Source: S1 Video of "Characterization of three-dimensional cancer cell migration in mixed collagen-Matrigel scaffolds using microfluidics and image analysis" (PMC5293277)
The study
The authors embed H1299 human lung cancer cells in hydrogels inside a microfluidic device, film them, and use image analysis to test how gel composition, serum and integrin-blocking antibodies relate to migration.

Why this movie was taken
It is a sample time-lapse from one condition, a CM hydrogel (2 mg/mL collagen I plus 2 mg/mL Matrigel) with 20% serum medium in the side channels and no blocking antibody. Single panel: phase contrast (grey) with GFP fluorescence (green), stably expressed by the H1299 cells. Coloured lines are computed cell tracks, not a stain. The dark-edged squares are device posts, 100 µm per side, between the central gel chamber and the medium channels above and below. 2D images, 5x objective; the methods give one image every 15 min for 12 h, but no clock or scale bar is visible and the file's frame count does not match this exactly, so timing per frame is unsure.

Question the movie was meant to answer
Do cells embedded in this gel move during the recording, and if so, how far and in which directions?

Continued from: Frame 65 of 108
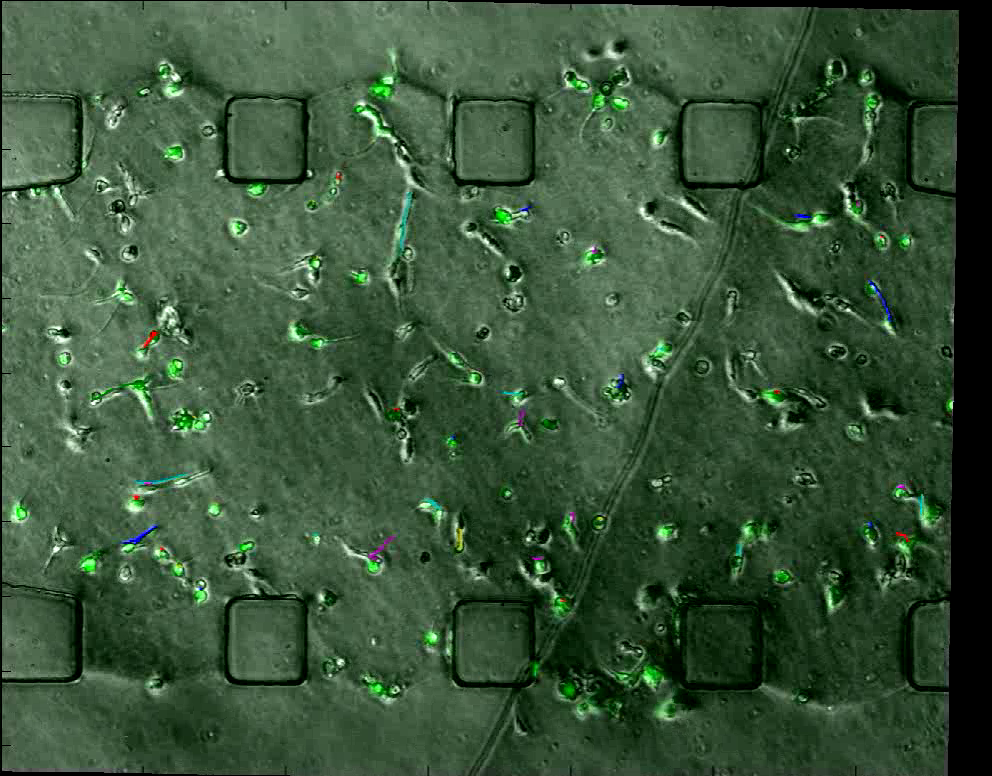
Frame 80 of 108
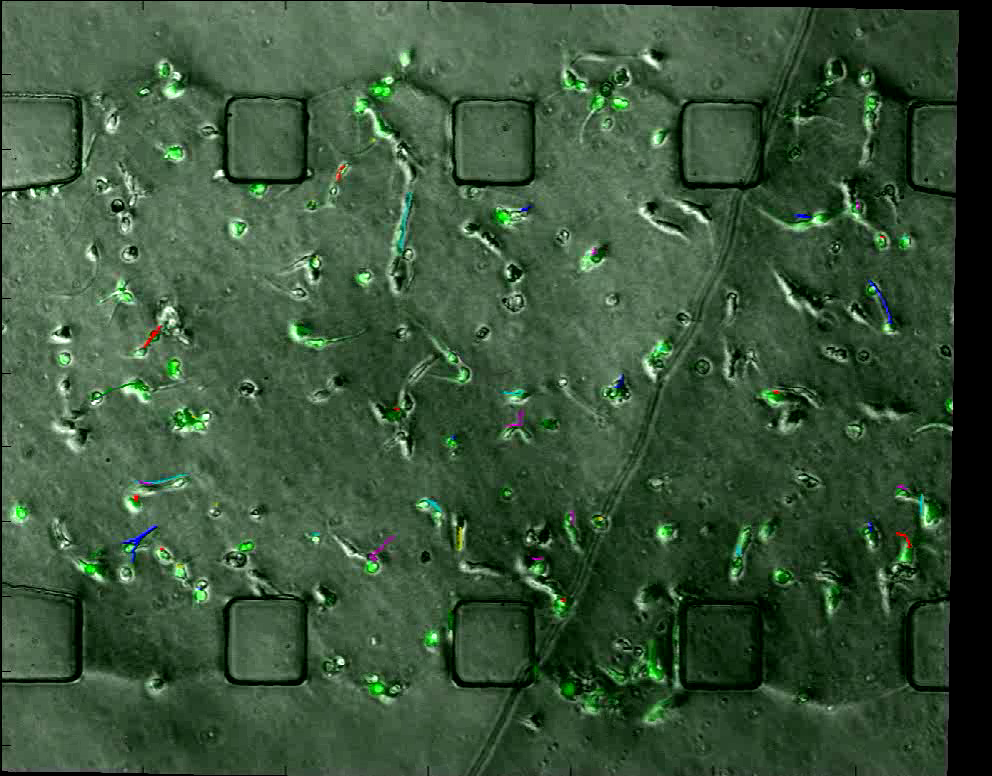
The H1299 cells now reshape more than they travel, and the earlier movers lose momentum. The central cell and the right-hand mover pause. The lower-left spindle withdraws its long tip by roughly 20–25 µm, and its front body only begins to back up, so that front was not permanently committed; its grip probably failed or contractility won.

Other cells swap one protrusion for another. A three-armed GFP-positive cell on the left loses its downward arm and becomes more elongated, with a thin process along the remaining axis. Above a lower post, one small cell stretches to about 50 µm, and a process now bridges two neighbouring bodies. This stretch holds through several images, so growth is likelier than focus flicker.

The gel edges are livelier. GFP-positive cells lengthen beside and along a lower post wall. The cell that left the upper gel edge moves its body another 45 µm through the medium channel and pays out a thin thread behind it, giving a span of about 100 µm. The smaller body now reads as a swelling on that thread, which fits one cell dragging a long tail, although a second small cell on it is not excluded. These cells probably crawl on device surfaces, where no matrix pores restrain them, so they should not count as 3D migration.

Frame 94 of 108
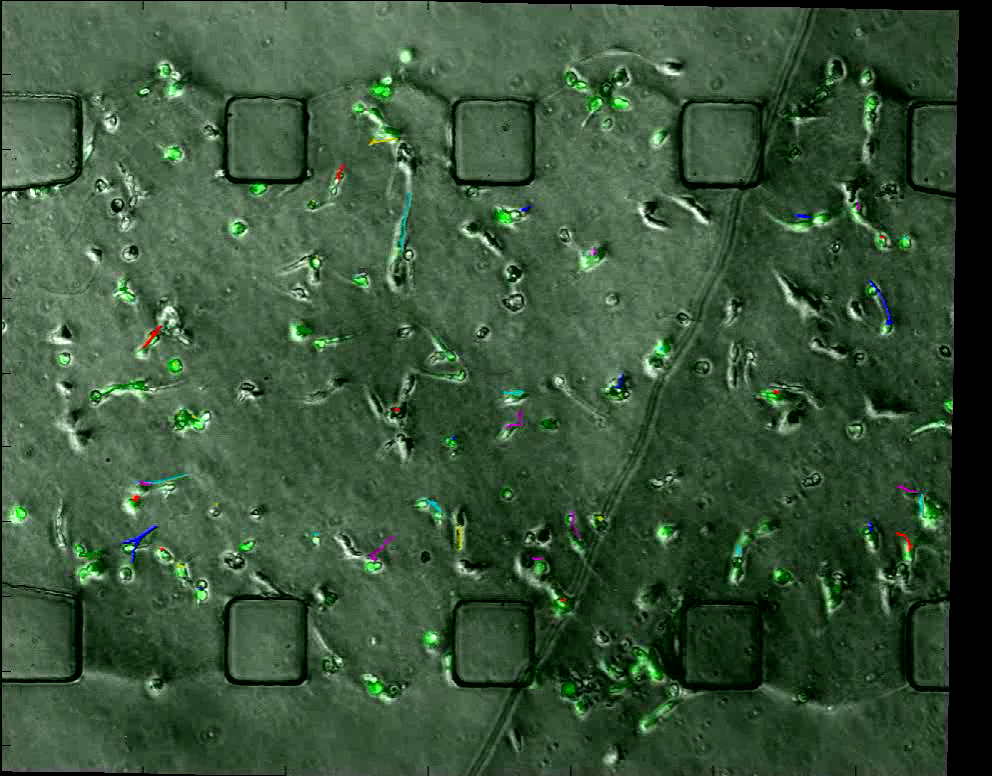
The H1299 cells keep exchanging protrusions without converting them into much forward travel. The central and right-hand movers stay paused, suggesting that their earlier runs were bouts rather than sustained migration. The lower-left spindle goes into reverse: its front body slides back about 20 µm toward the rear, following the tip that withdrew first, as expected when the front releases while contractility continues.

Above a lower post, one cell progressively reeled in its long process and its neighbour compacted, dissolving the bridge between them; failing adhesion or stronger contractility could explain this. Near the gel's centre, a two-armed cell lost one arm. Meanwhile a tracked cell beside the strand lengthened toward the lower posts and crept roughly 10 µm, and a GFP-positive spindle on the lower right bent toward its neighbour, perhaps touching it.

In the upper gap, a track jumps about 30 µm as a curved process vanishes, so it probably records a shape change, not migration. In the upper medium channel, the stretched cell's body moved about 25 µm more while its fine tail stayed attached back at the gel-edge group, probably crawling on a device surface.

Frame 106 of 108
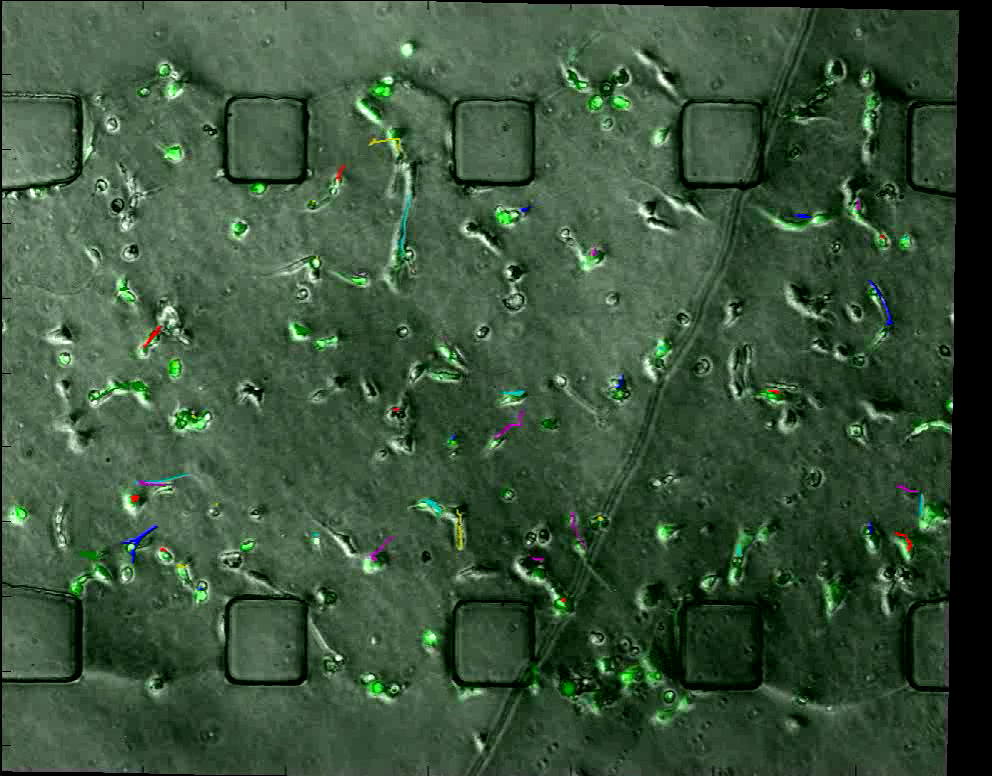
The H1299 cells end much as they began, with many reworking protrusions and few gaining ground. The clearest new traveller is a small tracked GFP-positive cell near the gel's centre, which moved roughly 15–20 µm obliquely toward the lower posts, mostly late in the interval, again suggesting brief bouts. The central and right-hand movers made little further progress, but the right-hand one turned its front sideways and sent a new process down to a round neighbour, so a paused cell can still repolarise.

Nearby, a cell let go of its lower neighbours and drew up beside a GFP-positive pair. In the upper left, a GFP-positive cell's faint 30 µm process thickened without lengthening, as if the cell filled a probe that held. The tracked cell beside the strand stretched its fine process to nearly 60 µm, and a tracked spindle above the lower posts reached its neighbour. By contrast, a spiky cell on the right compacted, as if its grip failed. In the lower left, a GFP-positive cell stretched onto a post corner.

In the upper medium channel, the stretched cell lost its long tail and turned, consistent with rear release while crawling. Most cells inside the gel finish close to where they started; the few clear movers covered tens of micrometres in individual directions, with no evident shared heading.

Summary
H1299 cells in this collagen–Matrigel gel extend processes, probably gripping through integrins and using actomyosin to pull their bodies forward; the movie shows only the shape changes and movement. New images appear about every second frame, close to the number expected for 12 h at 15-min intervals, so times are approximate but reasonable. Through frame 16, cells mostly reworked their processes. By frame 23 (about 2.5 h) the lower-left spindle had pushed its tip forward, and a body appeared in its front half soon after, then stayed still. Between frames 36 and 65 (about 4 to 7 h) the long central spindle's GFP-positive part and a right-hand cell travelled along processes already extended, leaving partners behind; another cell moved into line behind the central one. Both movers then paused. The lower-left spindle withdrew its tip by frame 80, and its front body backed up about 20 µm by frame 94. A small central cell moved late, by frame 106. Protrusion was common throughout, whereas lasting translocation was rare and came in bouts.

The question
Partly answered. Some embedded cells do move: by frame 106 the longest clear track, the central one, spans roughly 75 µm; the right-hand mover covered about 50 µm and several others about 40–50 µm. The posts and neighbouring cells stayed put, so bulk gel drift cannot explain this. Most cells finished within about a cell diameter of their start. Directions varied, but several of the longest movers headed toward the lower posts, so I cannot exclude a weak bias. Some tracks lengthen by jumps when a shape changes or cells overlap, and movement in depth is invisible. One condition cannot show the effects of gel, serum or integrins. In the paper's companion anti-β3 movie most cells look rounder from the first frame onward, which fits a role for integrin adhesion, but this is one movie of each.

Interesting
1. Long processes poorly predicted travel. Nuclear passage through gel pores, proteolysis or keeping adhesions may be limiting. In related work H1299 cells in the same type of gel slowed from about 12.5 to 5.6 µm/h when metalloproteinases were blocked (PMC6964905). I am confident of the mismatch but not its cause here. Nuclear and actin reporters, with protease or myosin inhibition and varied pore size, could separate these.

2. The farthest traveller was probably not migrating in 3D. A cell left the upper gel edge around frame 56, moved its body over 100 µm through the medium channel by frame 94 (about 4 h), trailed a long thread, then lost it by frame 106. It was probably crawling on a device surface, escaping the gel's confinement. I am moderately sure; confocal stacks and non-adhesive coatings would test it. Such cells could inflate 3D migration scores.

3. Several longer moves ran toward the lower posts, often along existing processes, and near the upper posts cells came to lie in file. This could be chance, slight pressure-driven flow, or fibres aligned by the cells themselves, which supports persistent migration of single cells in other collagen gels (PMC8956187). I have low confidence with so few movers. Replicates with bead-tracked flow, swapped reservoir heights and collagen reflection imaging would distinguish these.

